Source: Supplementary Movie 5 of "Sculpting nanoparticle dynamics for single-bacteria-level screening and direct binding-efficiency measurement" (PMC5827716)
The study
The authors use a laser interference pattern in a microfluidic channel (an optofluidic lattice) to hold small objects in bright hotspots against flow, study how particles move between hotspots, and test the system for screening antibodies on single bacteria.

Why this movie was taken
It is the Shigella flexneri version of the antibody test; a companion movie uses E. coli. Fixed S. flexneri, incubated with biotin-labelled antibody, are held in a hotspot while a streptavidin-coated silica microparticle (0.99 µm) arrives. Drawn schematics (a, b) come first, then microscope footage in two strips: top, anti-S. flexneri antibody (played at 50% speed); bottom, anti-E. coli antibody (12.5% speed). Red ellipses mark trapped bacteria. The paper does not explain the blue band; it is probably the laser light path. No fluorescent label on the bacteria is described. Laser 400 mW, flow about 50 µm/s; neighbouring hotspots are 1.4 µm apart sideways. No clock or scale bar seen in the supplied frames. On-screen text gives the authors' interpretation.

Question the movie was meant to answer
What do the microparticle and the trapped bacteria do when they meet, and does this depend on the antibody used?

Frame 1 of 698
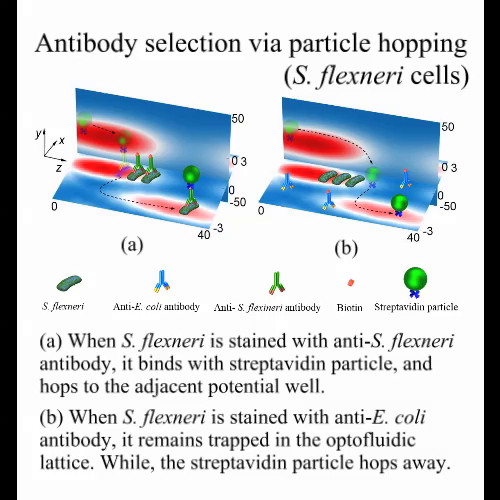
The system is a surface-recognition test on single bacteria, and no real cell has been shown yet. *Shigella flexneri* is a rod-shaped Gram-negative bacterium whose outer membrane carries lipopolysaccharide and proteins that antibodies can recognise; which of these the antibody here targets is not stated. The cells are fixed, so their surface antigens remain but they cannot grow or respond, and any movement will come from light, flow, diffusion or contact.

If an antibody binds the cell, it coats it with biotin, which streptavidin on the microparticle grips almost irreversibly. Light holds the bacteria in a hotspot against flow, and the arriving particle tests whether that bridge forms. The anti-*E. coli* antibody is a demanding control, because *Shigella* and *E. coli* are genetically very close and often share surface antigens.

This opening frame is a drawn prediction, not evidence. In (a), the matching antibody links one cell to the particle and the pair hops to the neighbouring well, leaving two cells behind. In (b), the anti-*E. coli* antibodies float unbound, three cells stay trapped and the particle leaves alone. The footage must show whether particle and bacterium really travel together, since joint movement would suggest binding, although a collision could also dislodge a cell.

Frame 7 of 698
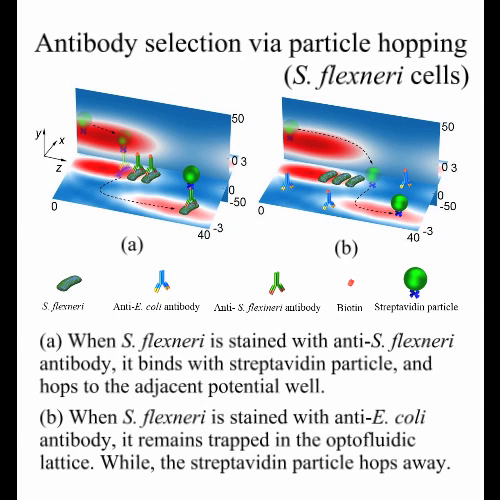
No *Shigella* cell, antibody or particle has done anything yet: the same drawn prediction is still displayed, so there is no evidence about binding so far.

The drawing does simplify the biology in ways that matter for the footage. It puts one antibody on each cell, whereas a bacterium carrying a well-recognised surface antigen would probably hold many, giving the streptavidin particle several biotins to grip and making the link hard to break. The two drawn routes also differ: in (a) the particle comes down onto the first cell in its path, while in (b) it passes over all three and descends beyond them. A particle that never touches a cell cannot test its surface, so in the anti-*E. coli* strip, failure to pair will count against binding only if particle and bacterium come into close contact.

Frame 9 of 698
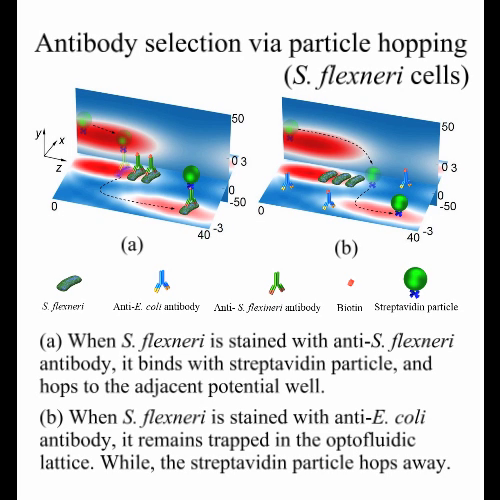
The *Shigella* cells have still not been shown: the drawn prediction is unchanged, so this interval adds no evidence about whether either antibody binds them.

One detail of the drawing bears on the control. In (b), anti-*E. coli* antibodies float free near the cells, at least some still carrying biotin. If unbound antibody really stayed in the fluid, its biotin could occupy the particle's streptavidin and make the particle less able to grip any cell, whatever was on that cell's surface. Washing after staining would normally remove it, but the background does not say whether that was done. A particle leaving alone would therefore fit an unrecognised *Shigella* surface, but blocked streptavidin would be another possible explanation.

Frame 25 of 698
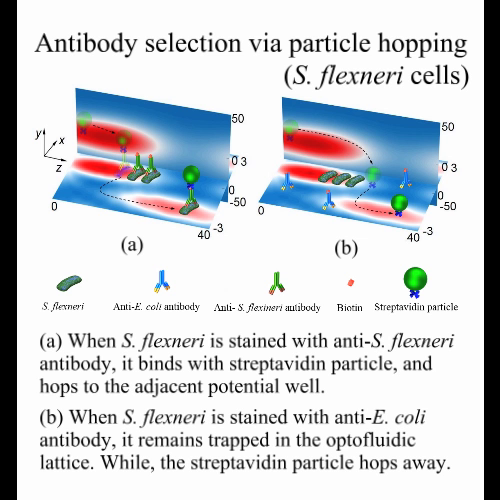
The *Shigella* cells have still not been shown. The drawn prediction is unchanged from the previous frame, so nothing has yet been learned about antibody binding.

The authors' two captions do make clear what the footage has to show. The streptavidin particle leaves the hotspot in both cases, so its departure says nothing about recognition, and the informative part is what happens to the bacterium. A fixed cell cannot swim or let go, so it should stay where light and flow balance unless something pulls or knocks it out. If antibody holds it to the particle, the two become one larger body, probably with more drag and a different optical force than the cell alone, and the cell is carried along. Even then, following the particle would show attachment, not which surface antigen was recognised, and a few encounters could not give a binding rate.

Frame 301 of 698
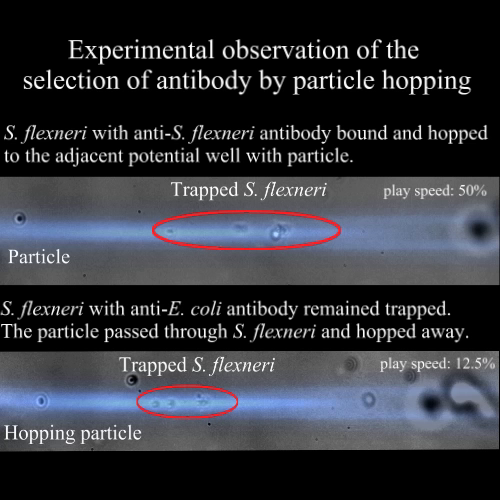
Fixed *Shigella* are now seen for the first time, held along the light path before either labelled particle reaches them, so neither antibody has yet been tested. The cells are faint because their watery bodies bend light only slightly more than the surrounding fluid; the silica particles stand out more.

In both strips some cells lie apart and others sit close together. Bivalent antibodies can cross-link bacteria, but there is a similar cluster with the anti-*E. coli* antibody, so crowding by the light or clumping during fixation could also explain it. With the anti-*S. flexneri* antibody, a bright, round body already touches the cluster farthest from the particle. It could be a cell seen end-on or another bead, so it should not later be counted as a new capture.

The anti-*E. coli* particle is already in line with its cells, whereas the other lies at the edge of the light path. Contact times will need correcting for the fourfold difference in playback speed.

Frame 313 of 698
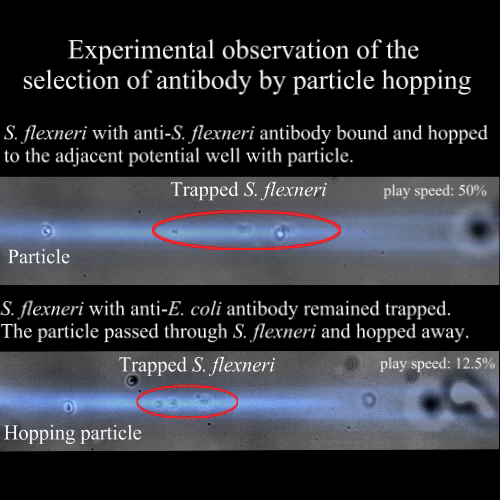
The *Shigella* cells remain held in both strips and neither particle has reached them, so antibody recognition is still untested. With the anti-*S. flexneri* antibody, the particle creeps in from the side, then surges along the light path once near its axis. Flow and optical attraction probably brought it in, and stronger radiation pressure then pushed it forward.

The cells and the bright body among them shift slightly the same way before contact. This qualifies my earlier claim that a cell should stay put unless pulled or knocked: the light holds cells sideways but apparently lets them drift lengthwise. They drift far less than the particle moves, probably because cells scatter less light than silica. Only movement matching the particle, or leaving the path with it, would suggest attachment.

The anti-*E. coli* particle also speeds up but slides off the axis. It covers a similar distance in about a quarter of the real time, so it may pass beside its cells, or touch them only briefly, weakening that control.

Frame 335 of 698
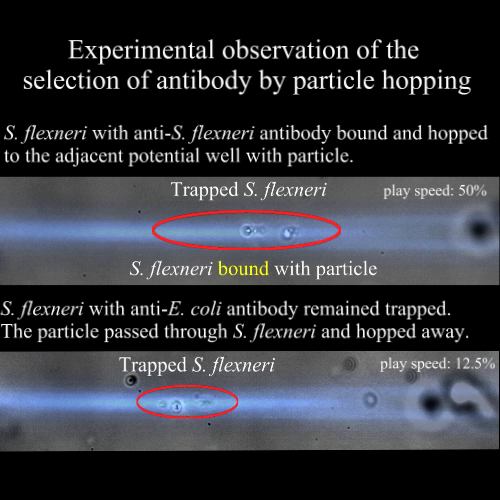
The two *Shigella* surfaces now appear to behave differently on their first encounter. With anti-*S. flexneri* antibody, the particle meets the lone cell on the axis, and the path behind it is then empty, although that cell had been clear there until contact. The cell has probably travelled with it, as expected if streptavidin grips biotin on its coat, though it could simply be pushed ahead; "Binding", flashed as they meet, and "bound" are the authors' readings. The particle's speed about halves at the encounter, then keeps falling to roughly a quarter of its peak. The timing fits picking up a cell, but one rod would probably not add that much drag, so a changing balance of light and flow likely contributes. The cells ahead drift forward, and the particle has now reached the next one.

In the anti-*E. coli* strip, the particle crosses the first cell without a sharp slowing; that cell stays behind, nearly still, and the particle now overlaps the second. This weakens my concern that it would miss the cells, although overlap does not prove contact at the same depth. The crossing takes less than half as long in real time, giving bonds less chance to form.

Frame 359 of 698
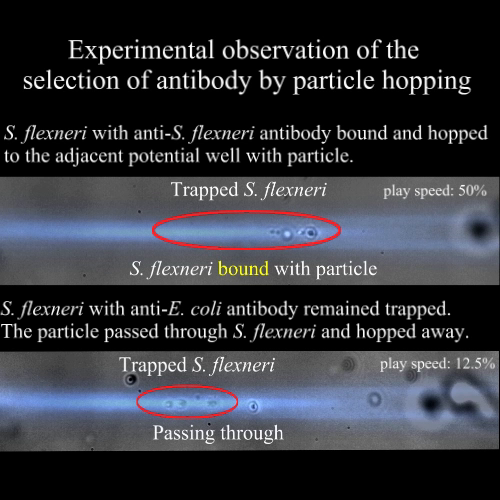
With anti-*S. flexneri* antibody, the particle does not gather up every cell it meets. It drives the second cell forward by about a cell length and onto the axis, then overtakes it and the nearly still bright body, leaving both behind. A small cell-like shape lies against the particle's rear, as a biotin-streptavidin link would allow, but it could be a cluster cell just being passed. Four bodies lay in the path and only three can now be counted. The lone first cell has not reappeared, so its capture remains the simplest reading, though which cell is missing cannot be proved. Even a coated surface may not bind at each encounter, perhaps because contact is glancing or the particle misses in depth.

In the anti-*E. coli* strip, the particle clears the last *Shigella* cell alone. Three cells and a faint round body beside them all remain, drifting forward slightly at most, so no lasting bond is evident, though the particle ran off-centre and faster in real time. It slows after clearing the cells, showing that slowing alone does not indicate a bound cell. Neither particle has yet hopped sideways out of its hotspot.

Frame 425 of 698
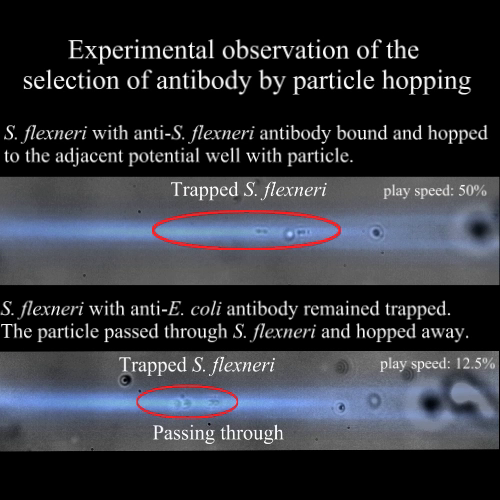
The anti-*S. flexneri*-treated cells in the cluster do not hold on to the particle, so this interval shows separation rather than capture. The cell at its rear in frame 359 moves forward briefly, then drops back as the particle pulls clear; I should now read it as a passed cell, not a bound one. Transient contact, fluid drag or light redirected by the particle could all move a cell this way without a durable biotin-streptavidin bridge. The trailing cell also slides slowly backward, so the lengthwise balance of light and flow probably shifts once the particle leaves. With the particle clear, three of the original four bodies are plainly left. The missing one, most simply the lone first cell, might still be attached, but the particle looks much as it did before contact and shows no distinct rod.

With anti-*E. coli* antibody, the three cells stay trapped while the particle moves well ahead alone. The first gains on the second, and the faint round body slides backward past them, so it is held less firmly. Both particles progressively slow, supporting weakening light forces rather than attached-cell drag as the shared cause. Neither has visibly hopped sideways yet.

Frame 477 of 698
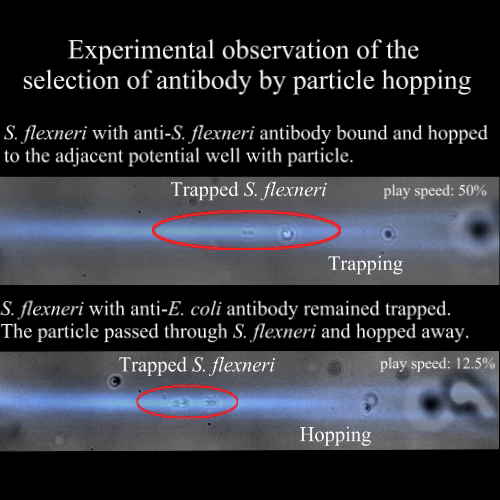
The *Shigella* cells keep separating from both particles, so neither antibody shows a visible cell being carried away here. With anti-*S. flexneri* antibody, the cell just passed by the particle slides backward onto the bright body until the two can no longer be told apart, while the trailing cell also retreats. Moving opposite to the particle rules out a lasting link to it. Their new contact could be antibody or streptavidin cross-linking, if the body carries either, but light and flow alone could also press them together.

The anti-*E. coli*-treated cells drift slightly backward, and the first two now lie almost side by side, at about half their original spacing. Antibody need not explain this, because light and flow can crowd cells. Unfocused bodies outside the light path drift backward too, so flow against the light probably contributes.

The anti-*E. coli* particle reaches a ring-shaped body beyond the cells, while the other particle creeps on with no distinct rod attached. The captions now read "Trapping" and "Hopping", but neither particle makes a clear sideways step, so cell transfer remains unproven.

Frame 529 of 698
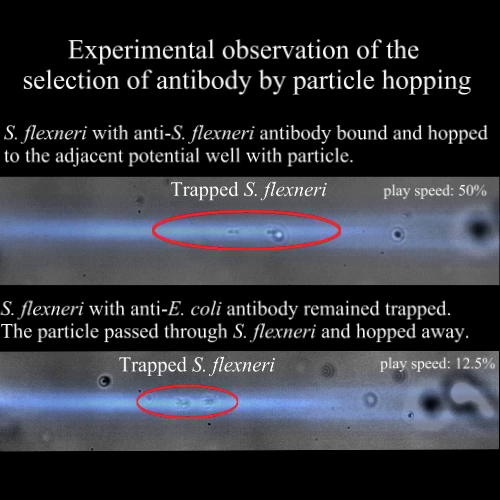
The anti-*E. coli* control now gives its clearest result: the particle makes a sideways step, and no *Shigella* cell goes with it. The particle lingers against the ring-shaped body, steps from its slightly off-centre track to the edge of the light path, then advances about twice as fast. The ring-shaped body stays put, so it is not carried either. Capture by a neighbouring hotspot would explain both the step and the speeding up. The close pair formed by the first two cells and the third cell barely move, while a faint cell-like body behind them drifts backward, so no lasting antibody bridge is apparent.

With anti-*S. flexneri* antibody, the particle only creeps forward and stays on axis, with no distinct cell attached. The retreating cell reappears at the rear of the bright body and still touches it. Having slid past, it was not rigidly fixed, which weakens my cross-linking suggestion. The trailing cell retreats faster than the bright body, probably because flow outweighs light push on them differently.

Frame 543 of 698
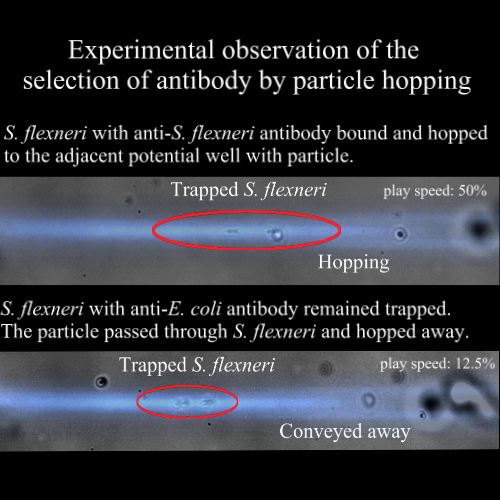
The *Shigella* cells are still held against the flow in both strips, and neither particle is visibly carrying one. With anti-*S. flexneri* antibody, an unfocused body outside the light is swept backward about ten times farther than the trailing cell or the bright body, so light is still resisting nearly all the flow on them. Their slow retreat therefore looks like a small imbalance between light and flow, not release.

The anti-*E. coli* particle keeps to its new lane and moves steadily forward while the close pair and the third cell barely move. Staying in that lane strengthens the case for capture by a neighbouring hotspot, and separation from the cells continues. The faint cell-like body behind them drifts back at least as far as bodies outside the light, so it is probably only weakly held. The ring-shaped body, left behind, now begins to slip back slightly too.

The anti-*S. flexneri* particle is now captioned "Hopping", yet it only creeps forward on axis without a distinct rod; paired transfer remains unshown.

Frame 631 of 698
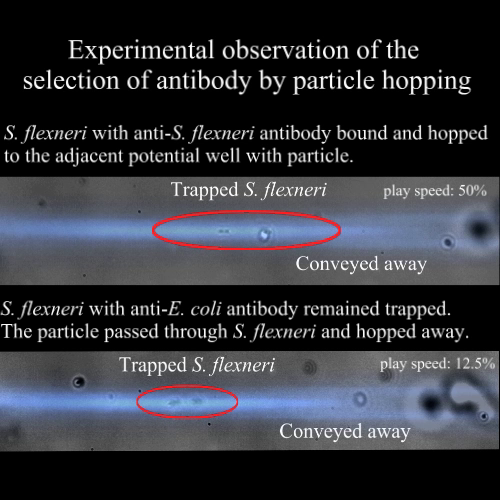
The anti-*S. flexneri* particle now hops too, but no *Shigella* cell visibly goes with it. It creeps along the axis, steps quickly to the edge of the light path, then advances several times faster and keeps that lane, as capture by a neighbouring hotspot would predict. No distinct rod accompanies it; a cell hidden behind it or standing end-on is possible, so the first lone cell's fate remains unresolved. Since the anti-*E. coli* particle made the same step, hopping alone does not report antibody recognition.

The cells left behind stay on the axis and slide slowly backward in both strips, probably because flow slightly outweighs the light's push. With anti-*S. flexneri* antibody, the bright body now retreats faster than the trailing cell, reversing the earlier order, so their speeds do not mark fixed differences in type. It also catches up with the cell at its rear until the two overlap, again arguing against a rigid link. The anti-*E. coli*-treated pair and third cell now retreat clearly rather than barely, while their particle moves away alone.

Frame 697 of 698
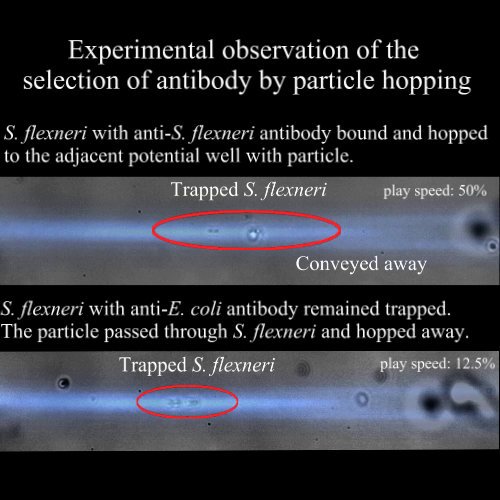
Both streptavidin particles are now carried along their new lanes with no visible rod, while the *Shigella* cells stay on the original axis. The anti-*E. coli* particle leaves the field of view, and the anti-*S. flexneri* particle moves steadily to its edge, so a neighbouring hotspot probably holds and pushes each one.

With anti-*S. flexneri* antibody, the trailing cell and bright body retreat by about the same distance, keeping their spacing, which fits flow slightly outweighing light on both. The cell that overlapped the bright body reappears on its forward side, so the two have slid past each other again and are not rigidly joined. The anti-*E. coli*-treated pair hardly moves and the third cell edges back toward it, so the clear retreat I described at frame 631 does not continue. The faint body behind them still drifts back about as far as an unfocused body outside the light.

The anti-*E. coli* strip shows passage without lasting attachment. The authors' bound-pair reading in the other strip rests on the first lone cell disappearing at the particle: three of four bodies remain, which fits one being carried off, but I cannot confirm its transfer. One encounter per antibody, at different contact times, cannot establish selectivity.

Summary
The assay asks whether an antibody can join a fixed *Shigella* cell to a particle. Antibody on the cell would present biotin for the particle's streptavidin to grip, while light holds the cells against flow. No clock is shown; the strips play at 50% and 12.5% speed, so equal frame intervals last four times longer in reality in the upper strip.

Drawings fill the frames before 301, where cells first appear. Around frame 323, the anti-*S. flexneri* particle meets a lone cell, roughly halves its speed, and the cell is no longer separately visible. It pushes and passes the other cells by frame 425 without keeping them: of four bodies, three remain. The anti-*E. coli* particle clears its cells by frame 359, alone, and all of them remain. It steps sideways by frame 529; the other does so around frames 571–591. Both end in a side lane, while the remaining cells stay on the original axis, some sliding slowly backward, probably because flow slightly exceeds the light's push.

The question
The movie answers partly. With anti-*E. coli* antibody, the particle crosses the *Shigella* cells, leaves every one behind and hops alone (frames 335, 359, 529), showing no lasting attachment. With anti-*S. flexneri* antibody, the lone cell disappears at the particle (frames 321–325) and never reappears behind it, which fits capture. However, the particle looks much the same before and after, no distinct rod is visible during the hop, and other cells are left behind (frames 359–425), so joint transfer is the authors' reading. The sharp slowing is weak support, because a particle in the mismatched *E. coli* control of the companion movie also slows abruptly among cells.

Both particles hop, so hopping alone does not report binding; in another movie of the study, a particle bypasses a trapped particle and hops with no antibody test at all. Antibody dependence is suggested but unproven: there is one run per antibody, and the control contact was faster and off-centre.

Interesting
First, the anti-*S. flexneri*-treated cells do not all stay with the particle. Antigen or antibody coverage may vary between cells, although glancing contact or a miss in depth is as likely. Confidence is high that cells were left, low on why. Fluorescent streptavidin could measure biotin per cell before repeated, centred encounters.

Second, the anti-*E. coli*-treated cells draw together. The first two halve their spacing between frames 301 and 477, and the third closes on them by roughly a quarter between 529 and 697. Light, flow or surface stickiness could do this; antibody cross-linking is less likely if this antibody does not bind. Confidence is high in the approach, low in the cause. Switching off the laser, and comparing no antibody with single-armed Fab fragments, would separate these.

Third, the trailing cell appears as two dark spots in line with the light path, at constant spacing from about frame 349 to the end, while the cell beyond it showed three in frames 367–425. One aligned rod with denser regions, a dividing cell fixed before separation, or two cells could look like this; so could optics, since both appeared differently when farther off axis. Confidence is low. Membrane and DNA stains would tell.

